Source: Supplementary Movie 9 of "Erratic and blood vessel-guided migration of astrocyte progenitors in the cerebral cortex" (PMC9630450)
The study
The authors label cells arising from the ventricular zone of the embryonic mouse cerebral cortex and film them, in brain slices and in living embryos, to learn how astrocyte progenitors move into the cortex.

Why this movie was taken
Earlier filming was in slice culture, so here the authors used two-photon imaging in the intact brain of a living E17 Flt1-DsRed mouse embryo, still connected to its anaesthetised mother by the umbilical cord. DsRed marks vascular endothelial cells (blood vessels, magenta). GFP (green) marks astrocyte progenitors, labelled by in utero electroporation at E15 with a plasmid system designed to exclude neurons. Where both signals overlap, the image looks white. The upper panel is an xy view and the lower panel an xz view of the same 3D space, reconstructed from a z-stack (1 µm steps). No gene was disrupted. Images were taken 1 min apart; the printed clock (h:mm) runs from 00:00 to 02:31. No scale bar is visible in the frames supplied.

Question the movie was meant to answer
What do GFP-labelled cells do over time in the intact embryonic cortex, and how are they positioned relative to blood vessels?

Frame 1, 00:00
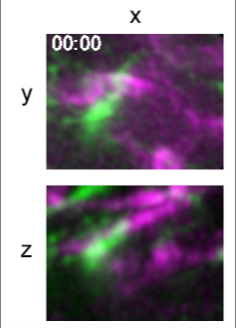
In this E17 cortex, with the embryo still connected to its mother, astrocyte progenitors are entering tissue already threaded with blood vessels. These progenitors descend from radial glia of the ventricular zone, which make neurons first and shift toward glia late in gestation. Neurons from the same zone typically climb radial glial fibres; how young astrocyte progenitors travel is less clear. Endothelial cells could offer them an adhesive track, basement-membrane matrix or secreted cues, and mature astrocytes eventually wrap vessels with endfeet. Filming GFP-labelled progenitors against Flt1-DsRed endothelium tests whether they move along vessels with circulation and tissue architecture intact.

At the start, one progenitor has an elongated soma with a process reaching obliquely onto a vessel segment. GFP and DsRed overlap along that process in both the xy and xz views, and in xz the cell's long axis lines up with the vessel, so the cell probably touches the endothelium rather than merely passing above or below it. Axial blur could still hide a gap of a micron or so. A second GFP-positive cell lies at the edge of the volume in xz, near other vessels. The stretched shape suits a migrating cell, but one time point cannot show movement or its direction.

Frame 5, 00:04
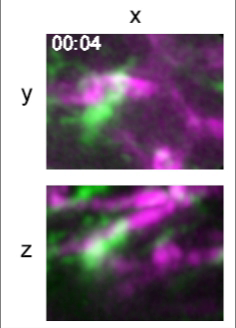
Over these four minutes the progenitor holds its place against the vessel. Its soma does not advance measurably, and the segment where GFP overlaps DsRed persists in every frame and in both views, which makes a stable attachment to the endothelium more likely than a chance crossing. A thinner extension continues past the vessel, so the leading process seems to run across or around it rather than end there.

The cell also keeps branches on the side away from the vessel: a short lateral process, and a tapering one that becomes more distinct by 00:02 and is still there at 00:04. Growth of that process is possible, but a small focal shift could also bring it into view. Actin-driven protrusions can change within minutes, whereas the soma typically moves more slowly or in steps, so this short pause does not argue against migration. The second cell's signal shrinks at the volume's edge, which could be cell movement or tissue drift.

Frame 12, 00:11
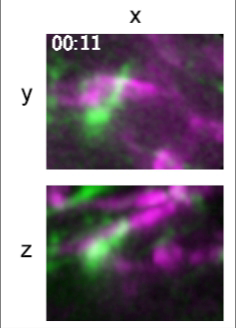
The progenitor holds both its position and its grip on the vessel while its rear branches flicker rather than retract for good. The short lateral process dims and brightens from minute to minute; it is still there at 00:07–00:08 and only faint by 00:10–00:11. The tapering rear process is distinct through 00:10 and reads as a broad, dim stub at 00:11. Such branches are probably actin-based protrusions that the cell extends and withdraws repeatedly while it samples its surroundings, though actin is not labelled here, so the cell has not yet committed to a single polarised shape.

The leading process still crosses the endothelium, with its GFP–DsRed overlap and its tip beyond the vessel both preserved, which strengthens the case for a lasting contact. It looks thinner and straighter at 00:11, but GFP and DsRed both weaken across the field in the same minute, so an optical change may explain that.

The second cell's GFP signal is now a longer streak beside the upper vessels in xz, so its earlier shrinkage was not a steady departure; extension and drift into the volume both remain possible.

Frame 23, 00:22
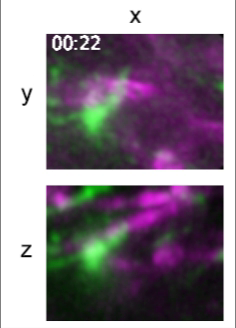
The progenitor stays attached to the vessel but slips back slightly while material shifts within its leading process. From about 00:15 to 00:22 its soma moves roughly a fifth of its width away from the contact in both views, against the slight sideways drift of the vessels. From 00:18 the leading process thickens into a swelling between contact and soma, clearest at 00:20 in both views; the swelling then draws nearer the soma and fades by 00:22. In migrating neurons, a dilation of the leading process near the soma takes up centrosome and Golgi before the nucleus follows [PMC4289176]. Here the swelling travels toward the soma and no soma advance has followed, so backflow of cytoplasm or partial withdrawal of the process fits at least as well. The tip beyond the vessel thins but persists, so the hold does not seem to be lost.

The rear keeps tapering on and off, at 00:12–00:13 and again from 00:18, so the cell is probably still extending and withdrawing protrusions there. By 00:22 a thin GFP-positive strand joins the soma from the side, where a fainter one showed at 00:12 and 00:18; it is probably the earlier lateral branch becoming visible again, or a neighbour's fibre crossing at that point.

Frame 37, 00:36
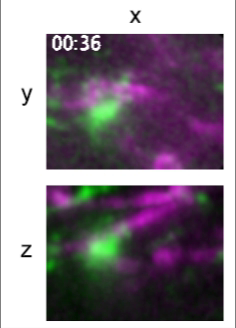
The progenitor now moves its cell body toward its contact on the vessel, the first clear soma advance in this movie. At 00:24 the soma is still broad-backed; by 00:27 it bulges into the base of the leading process, and from 00:31 to 00:36 its bright bulk lies further forward, with a dimmer tail behind. Both views show the shift, which comes to nearly half a soma width, while neighbouring vessels drift slightly the other way in xy, so tissue drift cannot explain it.

The tip beyond the endothelium gains little ground, so the gap between soma and contact shortens. From about 00:27 the stretch between them also thins until the tip reads as a separate knob on the vessel. The cell may be drawing its body up to an anchored process, by actomyosin contraction with microtubule pulling on the nucleus, none of which is labelled; with the link so faint, the cell could instead be pushing forward from behind or along a front out of sight. The swelling sank back toward the soma just before this step, so it could have been preparation for it or simply cytoplasm returning to the cell body.

The side strand seen at 00:22 no longer visibly joins the soma after about 00:29, consistent with a retracted branch or a neighbour's fibre the soma has left behind.

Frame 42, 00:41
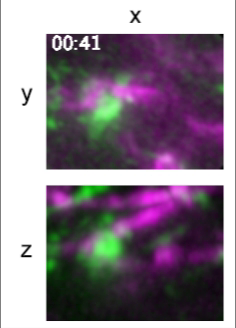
The progenitor keeps drawing its body toward the vessel contact, at least as fast as before until about 00:39 and then more slowly. Its soma gains roughly a fifth of its width in these five minutes, in both views, while the vessels shift much less and in xy the other way. The GFP–DsRed overlap stays almost in place, so the stretch between soma and contact shortens further. The tip beyond the vessel does not advance, which fits a body moving up to a fixed hold rather than a whole cell gliding along the vessel.

From about 00:39 the soma looks rounder in xz, with a dim, tapering tail still behind it in xy. Cytoplasm and probably the nucleus have gathered at the front while the rear has yet to follow. Rounding could also mark the end of a step or, less likely, preparation for division; no division is visible.

DsRed brightens across all vessels at 00:40–00:41, so the stronger overlap there need not mean broader contact.

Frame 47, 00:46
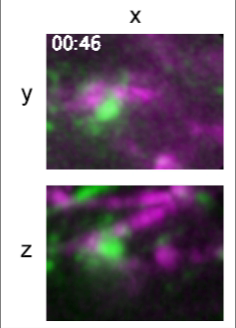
The progenitor slows and becomes more compact as its tail thins. The broad, dim tail behind the soma weakens from about 00:43 and by 00:46 only faint patches remain, leaving a compact, oval soma in xy. The soma still edges forward in both views while nearby vessels hold position or drift slightly the other way, so compaction and a small advance go together. Actomyosin contraction and release of rear adhesions could drive this, but the faint patches stay where the tail was instead of following the soma. They may be trailing material, or processes of a neighbouring cell that the tail had covered. Some of the fading could be optical, because DsRed dims too at 00:45–00:46.

The overlap with endothelium ahead of the soma persists in both views, so the cell may still hold the vessel as its rear changes. The process beyond is fainter, without clear retraction. Rounding up before division remains possible, but the cell shows no cleavage, so a pause within a migratory advance fits better.

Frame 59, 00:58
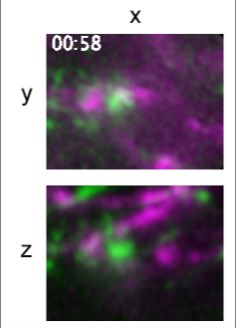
The progenitor resumes its advance and slides alongside the slanting vessel, moving into tissue just deeper than it. Its soma creeps on, nearly halts in xz at 00:50–00:54, then speeds up from about 00:55 to roughly a tenth of its width per minute. By 00:58 the front of the soma overlaps DsRed in xy, but xz shows the vessel slanting away while the soma keeps its depth: the soma's centre goes from about half a soma width off the vessel's midline at 00:46 to about a full width at 00:58. So the cell body probably passes beside the endothelium it had reached for, and contact loosens just as it accelerates. Release of that adhesion could be what frees it, though adhesion is not labelled. The soma stays single, which gives no support for division.

A gap opens between the soma and the vessel segment on its trailing side. As the soma clears that segment, GFP-positive structures remain there, probably belonging to a neighbour that the progenitor had hidden.

The process beyond the vessel is no longer distinct by 00:58, so the cell has probably shortened or absorbed it. A thin GFP-positive strand rising beside the soma becomes clearer in xz from 00:54, perhaps a trailing branch, perhaps a neighbour's process.

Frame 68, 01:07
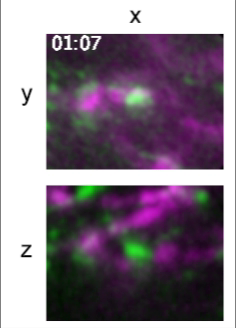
The progenitor moves its cell body on past the slanting vessel, so the spot its process had held was a waypoint rather than an endpoint. Its soma advances by about its own width in nine minutes: fastest around 00:59–01:03, slower at 01:05–01:06 without stopping, then picking up again by 01:07. Neighbouring vessels stay almost fixed, and in xy some DsRed-positive endothelium now lies behind the soma where it had lain ahead.

The overlap with DsRed persists in xy, but xz shows the soma well below the slanting vessel, by more than its own thickness at 01:07. The cell is therefore probably moving through the tissue beneath that vessel without gripping it at this point.

The soma also becomes smaller and more streamlined, losing over a third of its GFP-positive area in xy, and in xz it changes from round at 00:58 to tapered from 01:04, with its front nearing the next vessel cross-section. Narrowing would suit a cell squeezing through tight tissue, and a short protrusion could be gripping something ahead, but no distinct leading process shows. The strand beside the soma stays behind and breaks into faint spots, so it was either a trailing branch or a neighbour's process.

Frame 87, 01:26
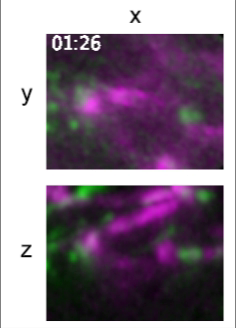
The progenitor makes its fastest move so far, carrying its cell body two or more soma lengths in 19 minutes and leaving the slanting vessel behind. Its soma speeds up sharply at 01:12–01:18, to about a quarter of its width per minute, then runs at about half that pace to 01:26, while the endothelium stays in place. With no long leading process visible, this differs from the earlier advance toward an outstretched contact; the cell may be using short protrusions and rear contraction below detection.

In xy the soma crosses tissue with little strong DsRed and ends beside another vessel segment, at nearly the same depth as that vessel in xz. The cell has thus gone from one vessel to the side of another, though contact is not shown. In xz it appears to overlap and pass a vessel cross-section around 01:10–01:20, yet xy shows that vessel well to the side.

As it slows, the soma changes form: it is crescent-shaped at 01:21 and has two lobes in both views at 01:24–01:25, so it may be starting to constrict. Its GFP dims by roughly 40% while other GFP-positive structures dim far less, so general bleaching is unlikely; local optics or the changing, shrinking cell shape are likelier.

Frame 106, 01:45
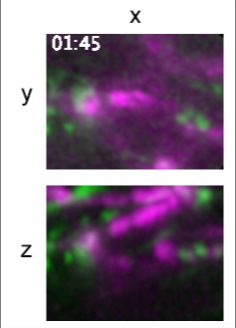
The progenitor's run ends and its cell body pinches into two, so the cell either divided here or constricted into two connected lobes. The dim, already notched soma of 01:26 becomes two smaller, rounded GFP-positive bodies by 01:29, separated by a darker gap in both views. They draw slightly further apart over the next few minutes, then keep a constant spacing, and both persist to 01:45, so focal flicker is unlikely. Their combined GFP is close to that of the soma just before, as expected if one cell supplied both. Cleavage by an actomyosin ring could do this within minutes, but neither chromosomes nor furrow is labelled, and the cell did not round up clearly beforehand. A body linked by a thin neck, as when a rear lobe lags behind the front, or fragmentation of a stressed cell would look similar.

Both bodies lie beside a vessel segment, at nearly the same depth and within about one of their own widths of its midline, with slight overlap but no proven contact; nothing here shows that endothelium caused the change.

At the end of the slanting vessel, a cap of GFP that the progenitor uncovered as it left grows brighter. DsRed brightens there too, so this could be optical, but a neighbouring cell evidently lies against that endothelium.

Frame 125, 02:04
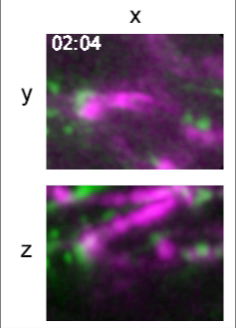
The paired bodies stay put beside the vessel instead of resuming migration, so the progenitor's fast run has given way to a pause of more than half an hour. Both remain through 02:04 with unchanged spacing, so whatever separated them is not a brief constriction. One grows brighter and rounder while the other stays smaller and dimmer. Two daughters with unequal GFP would look like this, and so would one cell with a main body and a lagging lobe; the inequality favours neither strongly. No leading process is visible on either. DsRed-positive endothelium lies alongside them at the same depth in xz, close enough for contact within the blur but without proof of attachment.

Elsewhere, a GFP-positive process beside another vessel's cross-section condenses into a distinct spot by 01:57, matched by a strand reaching that vessel in xy. A neighbouring progenitor may be contacting it. The slanting vessel's two DsRed segments also join from 01:54 in both views; endothelial rearrangement is possible, but a slight tissue shift could reveal an existing connection.

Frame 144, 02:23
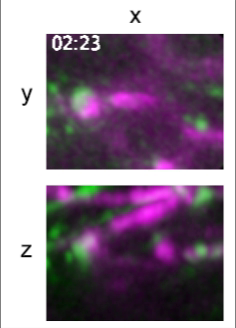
The progenitor's two bodies stay beside their vessel and become more unequal, which weakens the case for division. The brighter one gains GFP while the smaller one dims and is faint by 02:23, when a bridge of signal still seems to join them. The smaller body keeps its place in xy and its depth in xz as it fades, so it is not simply moving out of view. A lagging lobe or process whose contents pass into the main body would explain this; a daughter that is losing signal or dying remains possible. Neither body resumes migration.

A GFP-positive cell at the lower end of the slanting vessel also holds its place. Its profile varies a little, at times looking rounder, but its brightness and extent do not rise steadily over these 19 minutes. It keeps its overlap with the vessel end in both views, with no net travel, so adhesion is plausible without being proved.

The DsRed link along that vessel weakens from about 02:10 and a gap is clear in xz by 02:20, so the joining I noted at 02:04 was more likely optical or tissue shift than endothelial rearrangement.

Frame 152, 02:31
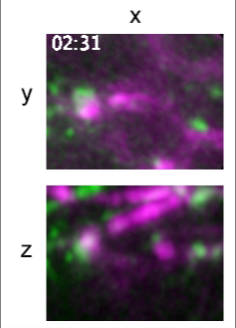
The progenitor ends the movie stationary beside the vessel it reached after its fast run, and its two bodies become one. The smaller companion shrinks to a faint stub joined to the brighter body and is no longer separate in either view after about 02:28. By 02:31 the remaining body is a short oval lying roughly parallel to the vessel and pointing toward where the companion had been. This looks more like a cell drawing in a lagging lobe or process than like two daughters, although the body is near the resolution limit and a fading daughter cannot be ruled out. My division reading at 01:45 is therefore unproven and now the less likely one.

At the slanting vessel's end, the neighbouring GFP-positive cell keeps its cap-like profile and its overlap with DsRed in both views, without net change.

Overall, one progenitor left one vessel, ran through vessel-poor tissue and stopped beside another, covering about five soma widths while the vessels drifted by less than one. Proximity at both ends fits vessel-guided movement, but proximity alone cannot show that endothelium guided it.

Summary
In late embryonic cortex, ventricular-zone progenitors turn toward making glia, and their offspring enter tissue already threaded with vessels. One GFP-labelled progenitor began stretched toward DsRed-positive endothelium. From 00:00 to 00:22 its leading process kept overlapping the vessel, its rear branches flickered, and its soma slipped back slightly as a swelling in the process moved toward the soma (00:18–00:22). From 00:24 the soma advanced, and the process tip stayed in place until it was lost from view. From about 00:55 the soma accelerated and passed beneath the slanting vessel, shrinking and streamlining. It then ran two or more soma lengths through vessel-poor tissue by 01:26, fastest at 01:12–01:18, and stopped beside another vessel. There it became two-lobed (01:24) and then two small bodies (01:29). The smaller one dimmed, stayed linked, and was no longer separate by 02:31. Another GFP-positive cell, uncovered as the progenitor left, stayed against the slanting vessel's end without net travel.

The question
The movie answers this partly. It clearly shows a GFP-labelled cell migrating in the intact cortex, alternating slow, fast and stationary phases and covering about five soma widths while the vessels drift by less than one (compare 00:22, 00:58 and 01:45). Vessels lie at both ends of its path: its process overlaps endothelium in both views at 00:00–00:22, and it ends beside another segment at matching depth at 01:45–02:31. In between it is off the endothelium: at 01:07 xz places the soma more than its own thickness below the slanting vessel, and the fast run crosses tissue with little DsRed. So the cell moved from one vessel to another rather than gliding along one throughout. Blur prevents proof of contact, and one migrating cell without a vessel perturbation cannot show guidance. The second cell, at the vessel end at 01:45 and 02:31, shows proximity without travel.

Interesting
First, the soma closed on a nearly fixed process tip (00:24–00:46), after a swelling had drawn back toward the soma. In neurons a dilation near the soma takes up centrosome and Golgi before the nucleus follows [PMC4289176]; here its backward travel and the thinning link make that comparison uncertain. I am fairly confident of the soma advance, but not of the mechanism. Nuclear and centrosome markers, with acute myosin II inhibition, would test it.

Second, the cell accelerated as it separated from the slanting vessel (00:55–01:18) and stopped on reaching another. Endothelial adhesion may hold the cell and its release may free it to cross to the next vessel. The speed change is clear in this one cell; its cause is a guess. Tracking many cells against three-dimensional vessel distance, with a membrane reporter and integrin blockade, would test this.

Third, the signal split at 01:29, yet the smaller body later dimmed at a constant position and depth while the larger brightened, and a bridge joined them near the end (02:23–02:28). This looks more like one cell drawing in a lagging lobe than division, though an unequal daughter or a damaged, fragmenting cell remains possible. My confidence in division is low. Histone and membrane reporters would distinguish these.

